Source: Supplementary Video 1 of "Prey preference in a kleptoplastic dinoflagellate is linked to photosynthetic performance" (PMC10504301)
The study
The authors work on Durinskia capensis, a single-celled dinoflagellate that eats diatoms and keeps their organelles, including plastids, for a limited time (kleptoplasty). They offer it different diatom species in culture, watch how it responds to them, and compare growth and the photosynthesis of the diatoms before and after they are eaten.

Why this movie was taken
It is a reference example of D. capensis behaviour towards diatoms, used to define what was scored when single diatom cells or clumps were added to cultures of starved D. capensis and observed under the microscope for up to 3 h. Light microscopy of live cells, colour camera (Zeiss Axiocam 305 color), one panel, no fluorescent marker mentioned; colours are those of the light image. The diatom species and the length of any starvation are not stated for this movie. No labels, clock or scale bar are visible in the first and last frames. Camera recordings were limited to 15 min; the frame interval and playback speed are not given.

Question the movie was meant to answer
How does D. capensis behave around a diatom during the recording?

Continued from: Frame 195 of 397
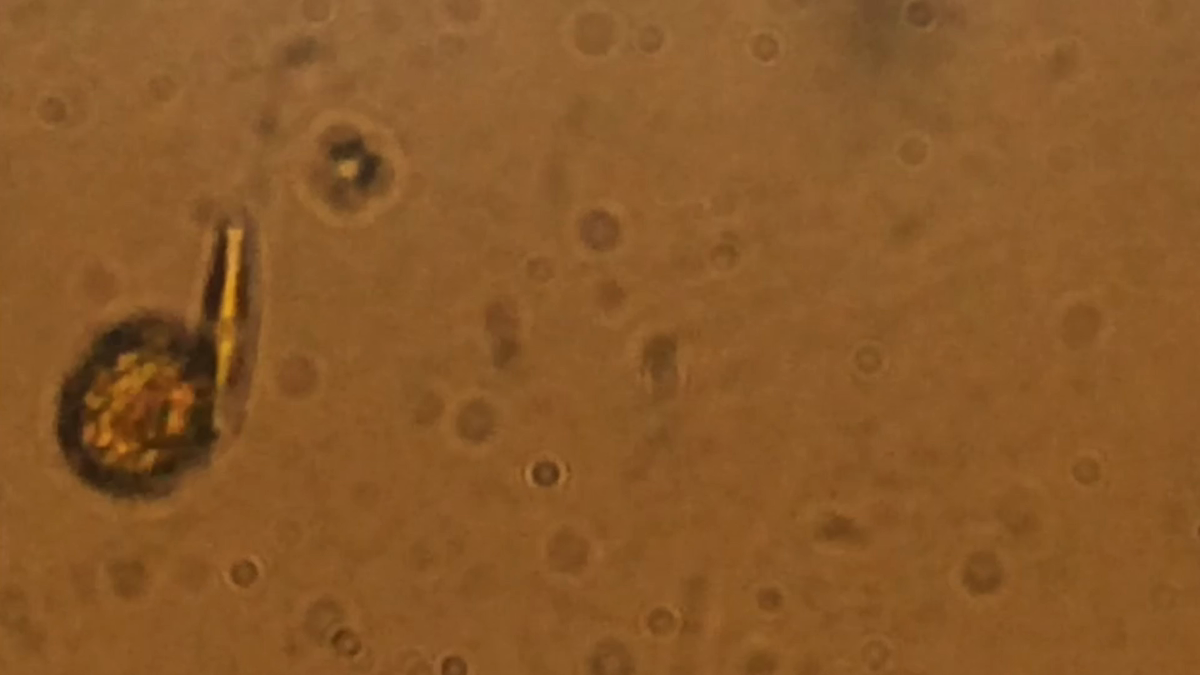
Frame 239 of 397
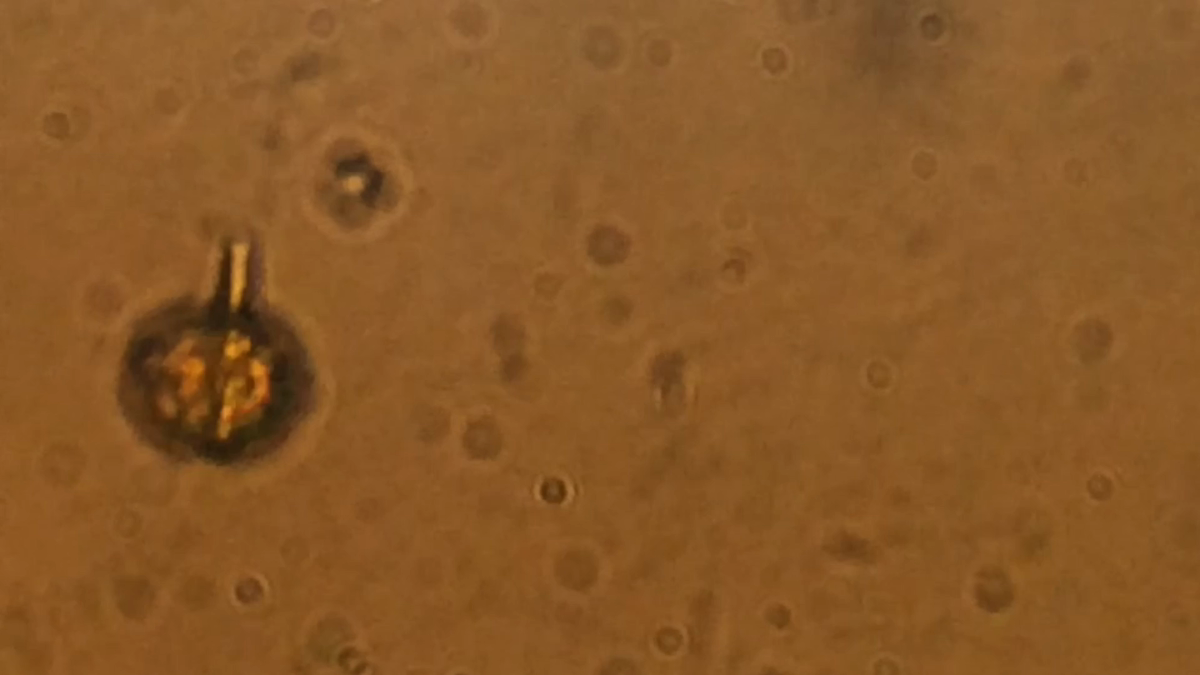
*D. capensis* goes from pressing against the diatom's flank to lying squarely across it, perhaps bringing its feeding side to the prey. For most of the interval it keeps pressing over the lower half and partly withdrawing, with a granular plastid ring and a reddish spot inside it. One press carries it half-way onto the frustule with its plastids briefly parted into two lobes, but it slips back at once; soon after, it withdraws far enough to expose the diatom's whole length, still pigmented. Then, over about six frames, it swings sideways and up the frustule by nearly half its width. Its outline becomes broader and its plastids separate into two lobes on either side of the diatom's axis.

This pose resembles the earlier move onto the diatom, so it may be a repeated alignment. A bright line between the lobes continues the diatom to about where its lower tip should lie. A small notch in the outline near the gap between the lobes could be the girdle in profile, which would put the girdle along the diatom and the sulcus roughly across it, but neither groove is clearly resolved. Only about a third of the diatom stays free, while the free tip has merely drifted with the particles: the predator moved, not the prey, which lies above or below it.

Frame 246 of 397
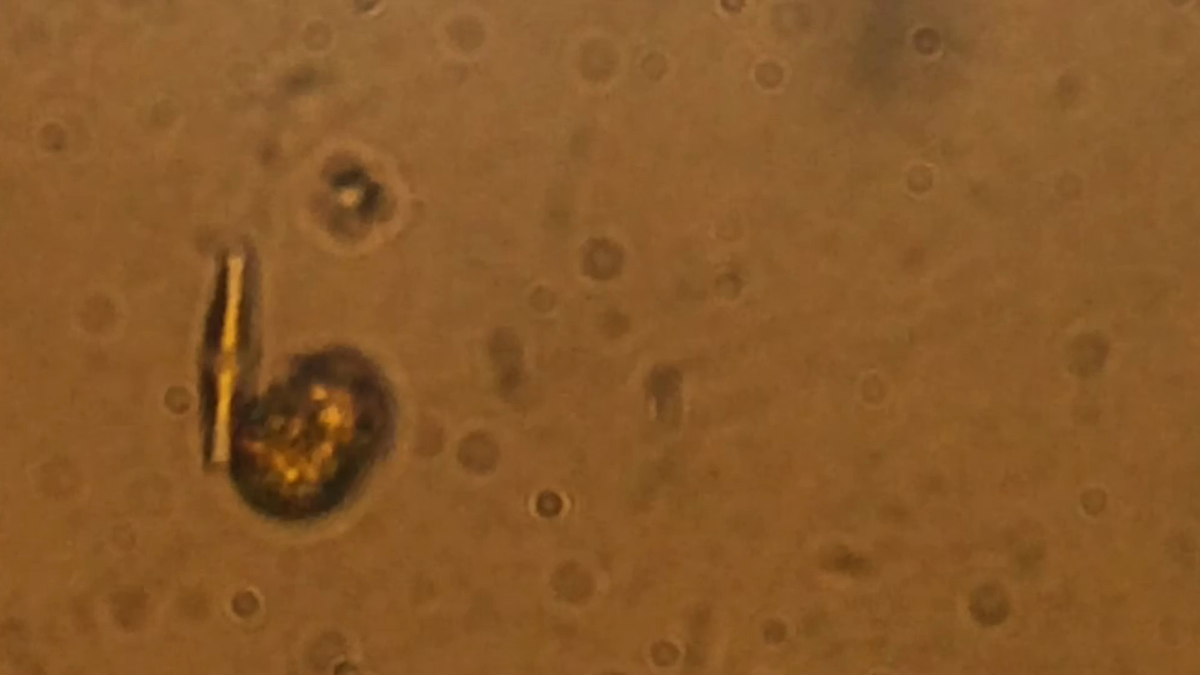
*D. capensis* dismounts again, but on the far side: it rolls over the diatom from the flank it had been working to the opposite one, where it began the recording. The straddle was thus again a passing stage in a change of flank. It first turns while still over the prey: the outline narrows and the two plastid lobes merge into a ring. It then slides sideways, uncovering the lower half, and ends tilted with one end against that half. The earlier straddle led to the same kind of crossing, which suggests a repeated manoeuvre, probably flagella-driven.

As the cell tilts, its rounded outline gains a notch facing the diatom. A stiff theca is unlikely to fold this quickly, so the notch is probably a groove seen in profile, either the girdle or the sulcal depression. Faint orange-red material near the contact would suit an eyespot, which lies on the ventral side in this species (PMC6642167), modestly favouring a ventral side turned to the prey, but no peduncle is resolved.

The diatom keeps its full length and pigment in both halves and only drifts with the particles, so it has been neither visibly emptied nor towed.

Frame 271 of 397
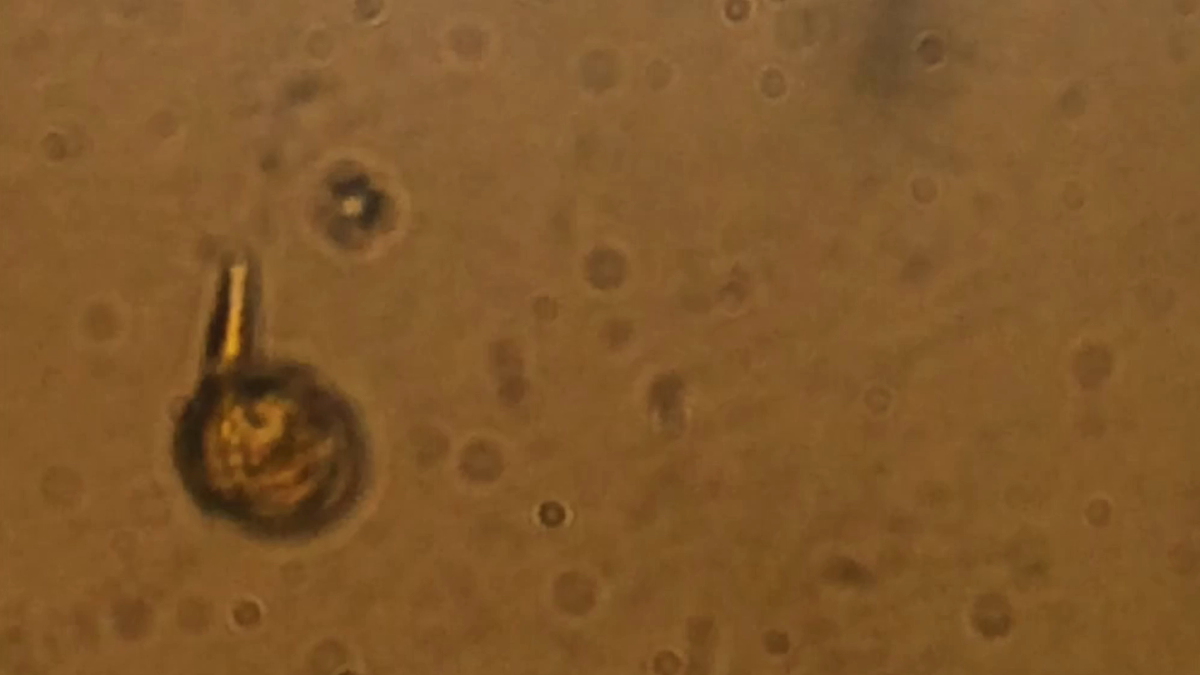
*D. capensis* makes another approach-and-retreat cycle and ends over the diatom's lower half, so handling continues without demonstrated ingestion. It separates slightly, returns to cover part of that half, then backs off far enough to leave a clear strip of water between the cells. Firm surface-to-surface attachment is therefore unlikely, though a thin, unresolved tether could span the gap. It then swings back and, in the last step, slides quickly across the frustule.

While turning, the predator shows two plastid lobes split by a dark band, with an indentation on the side away from the prey. That fits the girdle seen side-on and weakens my earlier reading of the notch as evidence for a ventral side facing the diatom. The plastids then form a ring and finally curved streaks, probably partly blurred by rotation.

The fully exposed diatom kept its length and pigment midway through, and its free tip has since only drifted with the particles. The present overlap repeats earlier reversible ones, this time without a visible line continuing the diatom.

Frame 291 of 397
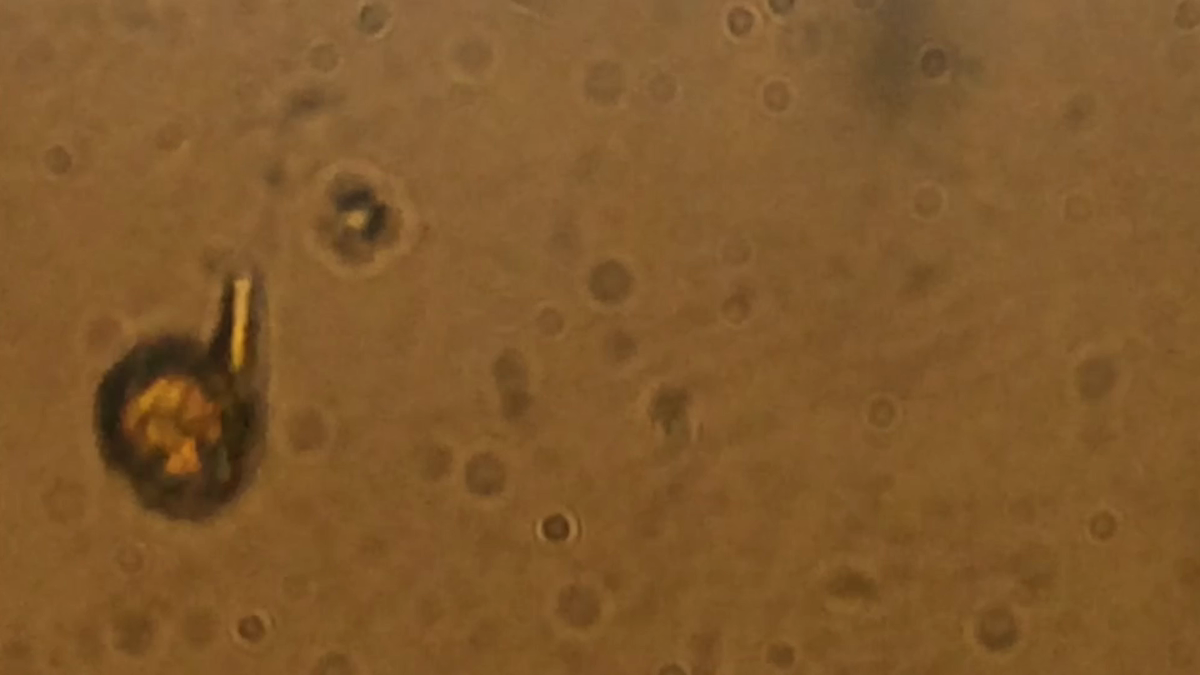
*D. capensis* repeats its approach-and-retreat handling, crossing the diatom's lower half to the opposite flank, so the overlap in the last note was again reversible. It first centres itself on that half, then moves off quickly, leaving the lower half exposed down to its tip. After a brief stay alongside, it swings back over the same half and finally begins to slip off on that flank. Returning to one half suggests local attraction or a slack tether, although no filament or feeding structure is resolved.

Alongside the prey, the predator's outline narrows and its plastids split into two lobes; they become a ring, then a granular cluster, as it moves back on. A stiff-walled cell rotating between views would do this without deforming.

When exposed, the diatom has its usual length. Its lower half looks darker and less evenly pigmented, but the predator's margin shades it, so loss of contents is not shown. The free tip moves only with the drifting particles, giving no sign of towing or engulfment.

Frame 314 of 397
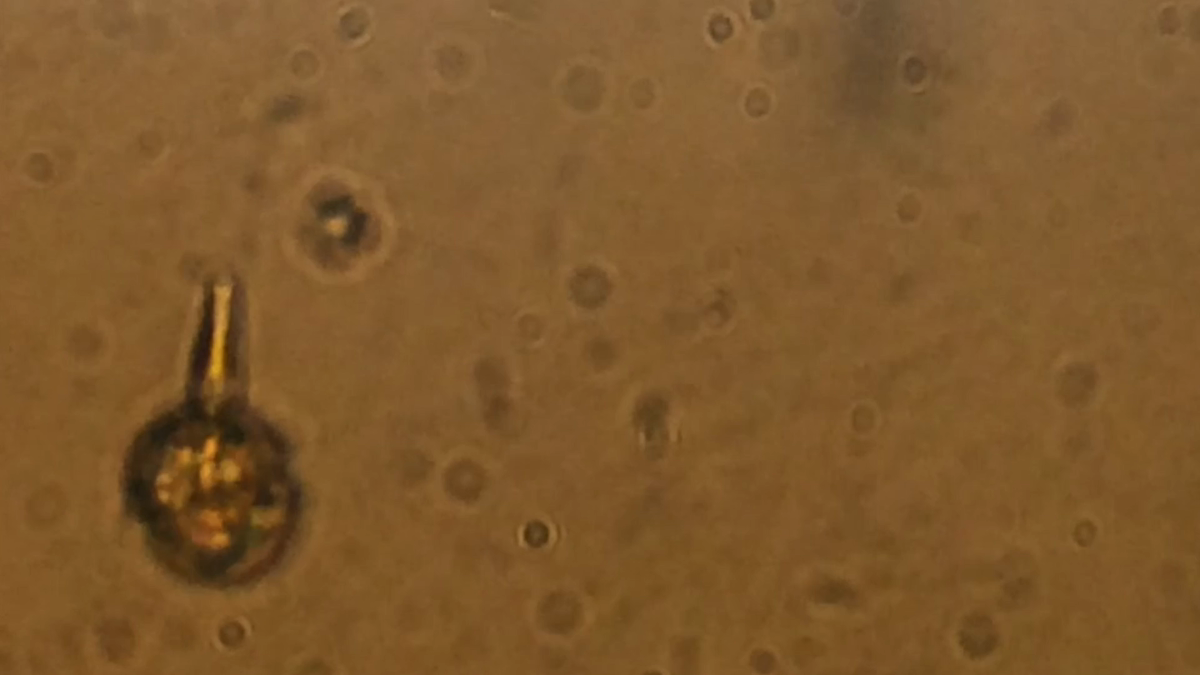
*D. capensis* stays on the diatom and shifts along it towards the lower tip, so that the two cells end nearly in line. The sideways slip in the last note did not become a departure. The predator swings back onto the diatom's axis and slips partly off that flank again twice, so its to-and-fro rocking continues even from on top of the prey, then re-centres and moves down in a quicker final step. Its plastids change from a cluster to a ring and then to scattered granules, as expected when the cell keeps tilting.

When the predator is centred, a short bright streak among its plastids continues the diatom's line, so the hidden lower part is probably seen across or through it. Contact near a frustule's end could suit a cell that must pierce the wall; in other work *D. capensis* attacked the marginal part of a diatom (PMC6642167). More of the diatom is now exposed than before. The pigment narrows to a paler stretch near the junction, probably the mid-cell gap seen earlier. The free tip only drifts with the particles, so repositioning is what the frames show, though a hidden attachment remains possible.

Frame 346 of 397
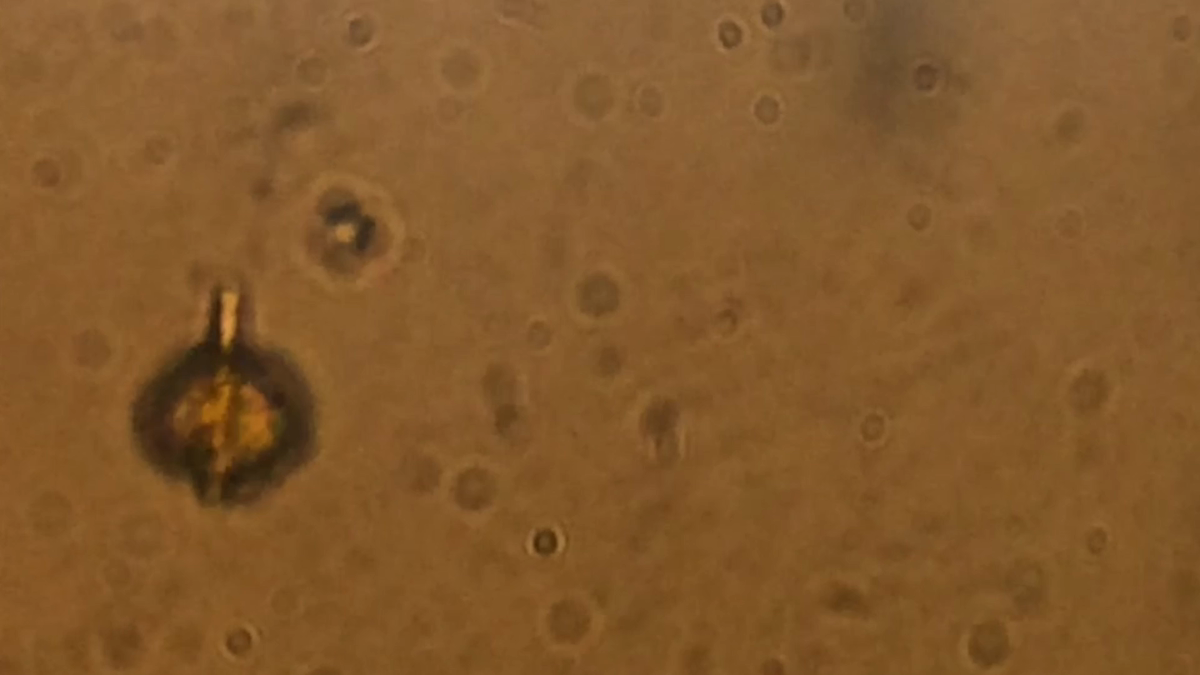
*D. capensis* moves from the diatom's lower end back up the frustule and lies squarely across it, the third such alignment. For most of the interval it rocks from side to side over the lower end, slipping partly off one flank and re-centring every seven or eight frames. In the last step it then advances quickly toward the free tip, becoming shorter along the diatom's axis and broader across it, as a stiff, flattened cell would on tilting.

The free part shrinks by more than half, but the diatom's tip only drifts with the particles, so the predator moved over the prey. A streak continues the diatom through the plastid mass to a small projection beyond the predator's opposite margin, about one diatom length from the free tip. This is probably the lower tip, so the predator now lies across the diatom's length and not at its end, although a groove in its outline could look similar. Feeding by peduncle could begin in this pose but is not shown.

A blurred, pigmented swimmer crosses the far side briefly without approaching, again suggesting chance traffic.

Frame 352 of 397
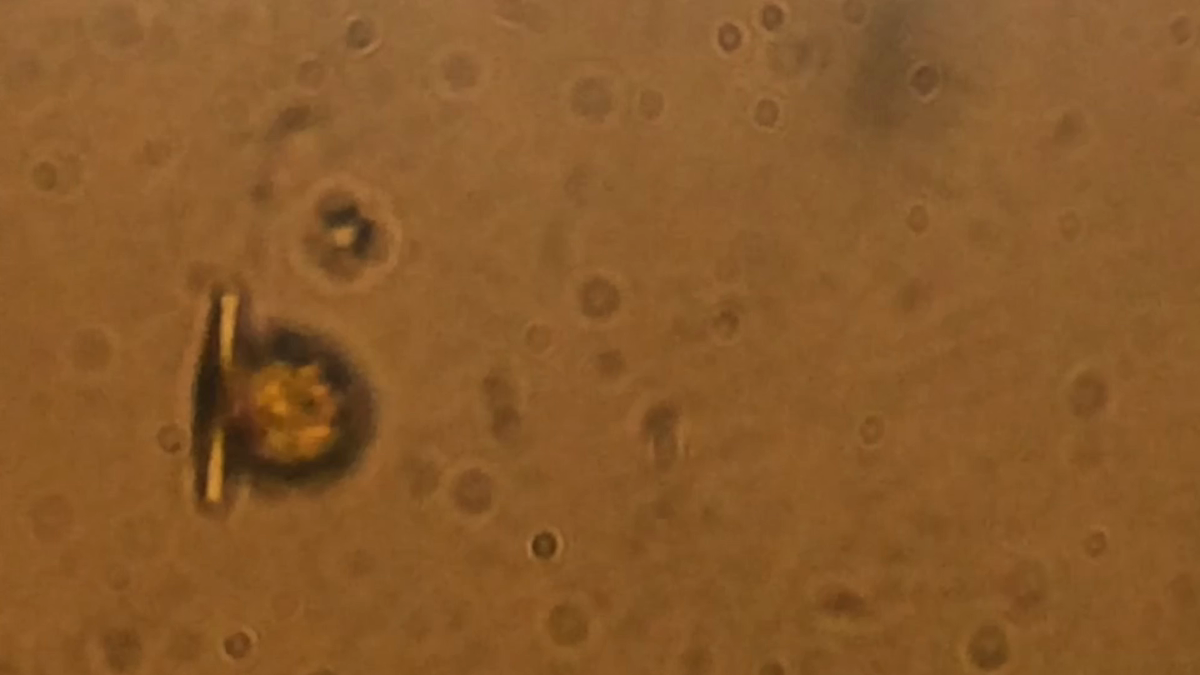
*D. capensis* dismounts for the third time, rolling off the diatom onto one flank, so the squarely crossing pose was again reversible. It first turns while still over the prey, with its plastid lobes merging off-centre as the lower tip emerges. It then slips sideways in one quick step and afterwards only moves slightly farther off, while the plastids re-sort from an oblique streak to a rounded cluster, as continued rotation would produce.

The emerging tip confirms that the small projection in the last note was the diatom, not a groove of the predator. Both ends are now free, at unchanged length and position, so the prey was not swung by the roll. Contact now centres on the middle of the frustule, not the lower half. The predator's dark margin hides any junction there, including any peduncle, and a faint reddish patch faces it, so a preferred face, perhaps ventral, remains possible. Local attachment or a short tether could keep the cell here, but neither is resolved.

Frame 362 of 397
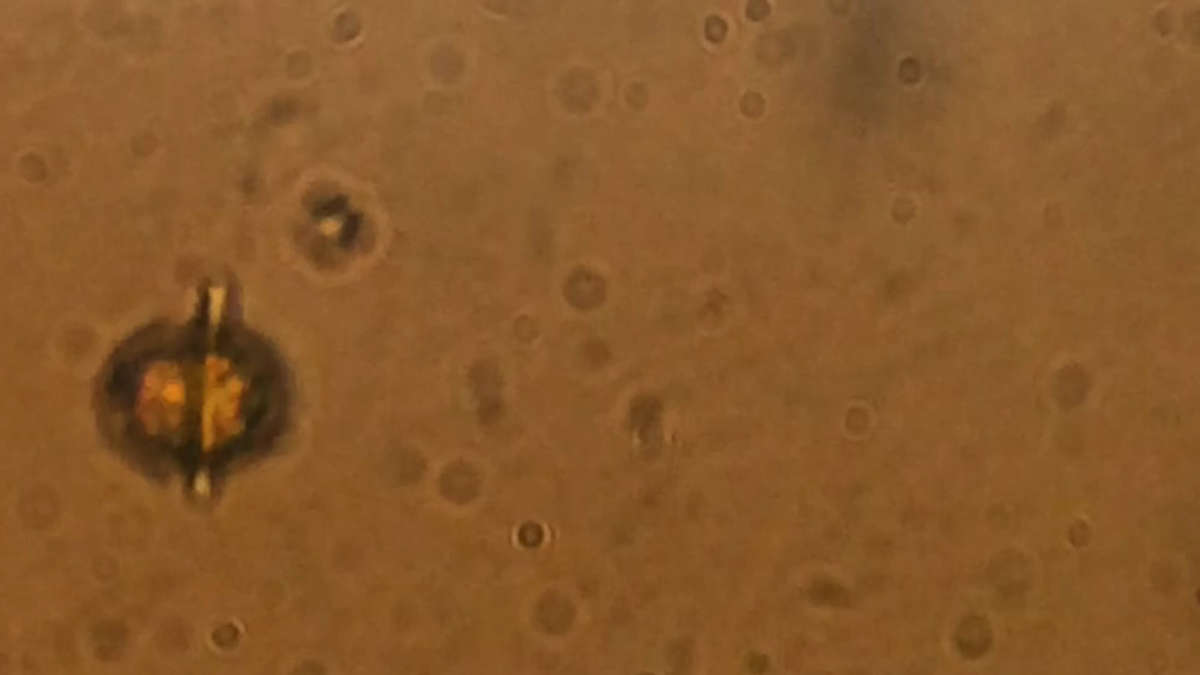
*D. capensis* climbs back onto the diatom, its fourth square alignment and the first centred on the middle of the frustule, so the roll-off in the last note was a pause in handling, not a departure. While still on the flank it turns, its plastids re-sorting into an oblique band and its outline becoming more angular. It then crosses the frustule in one quick move, slips back slightly, and advances again until it is broadest across the diatom, with a plastid lobe on either side.

Both diatom tips project, and a bright line joins them through the predator, so the prey is probably seen above, beneath or pressed into a groove of the stiff-walled cell. Its length is unchanged and it only drifts with the particles, so it is not being drawn in end first. Reddish material now lies in the outer part of one lobe, away from the prey, which weakens the idea of one face held constantly toward it. Repeated straddling suggests a search for a feeding position, but no feeding structure is resolved.

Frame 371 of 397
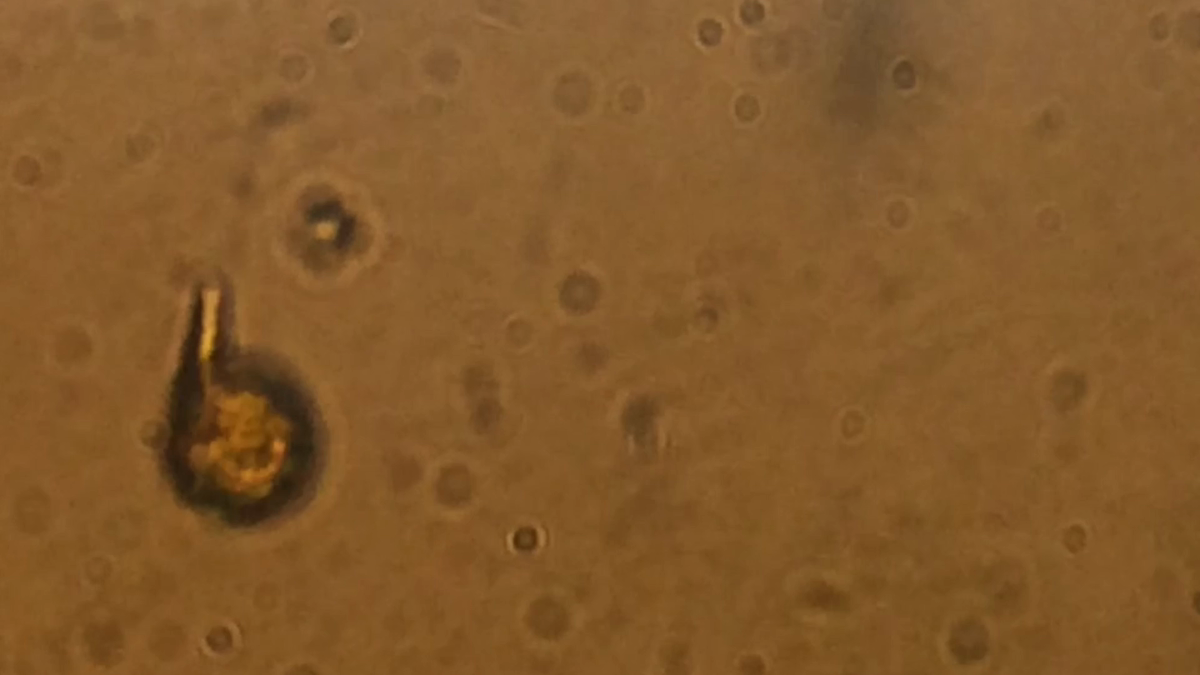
*D. capensis* gives up its fourth straddle, sliding down the frustule and then rolling partly off onto a flank, so handling continues without shown ingestion. It first shifts steadily toward the lower end, covering that tip while exposing more of the opposite half. It then moves sideways more quickly until its centre lies beside the diatom's axis. Meanwhile its two plastid lobes merge into a ring and then a compact granular mass, and its broad outline becomes narrower, as expected when a stiff, flattened cell rotates.

During the slide, a bright line continues the diatom through the plastid mass, so the prey probably lies across or beneath the predator, perhaps along a groove. The free tip only drifts with the particles and more of the diatom is exposed than before, the opposite of being drawn in. The contact site travelling along the frustule suits repeated repositioning or a slack tether better than a fixed grip. The lower half is still hidden under the predator's dark margin, so hidden attachment or local feeding cannot be excluded.

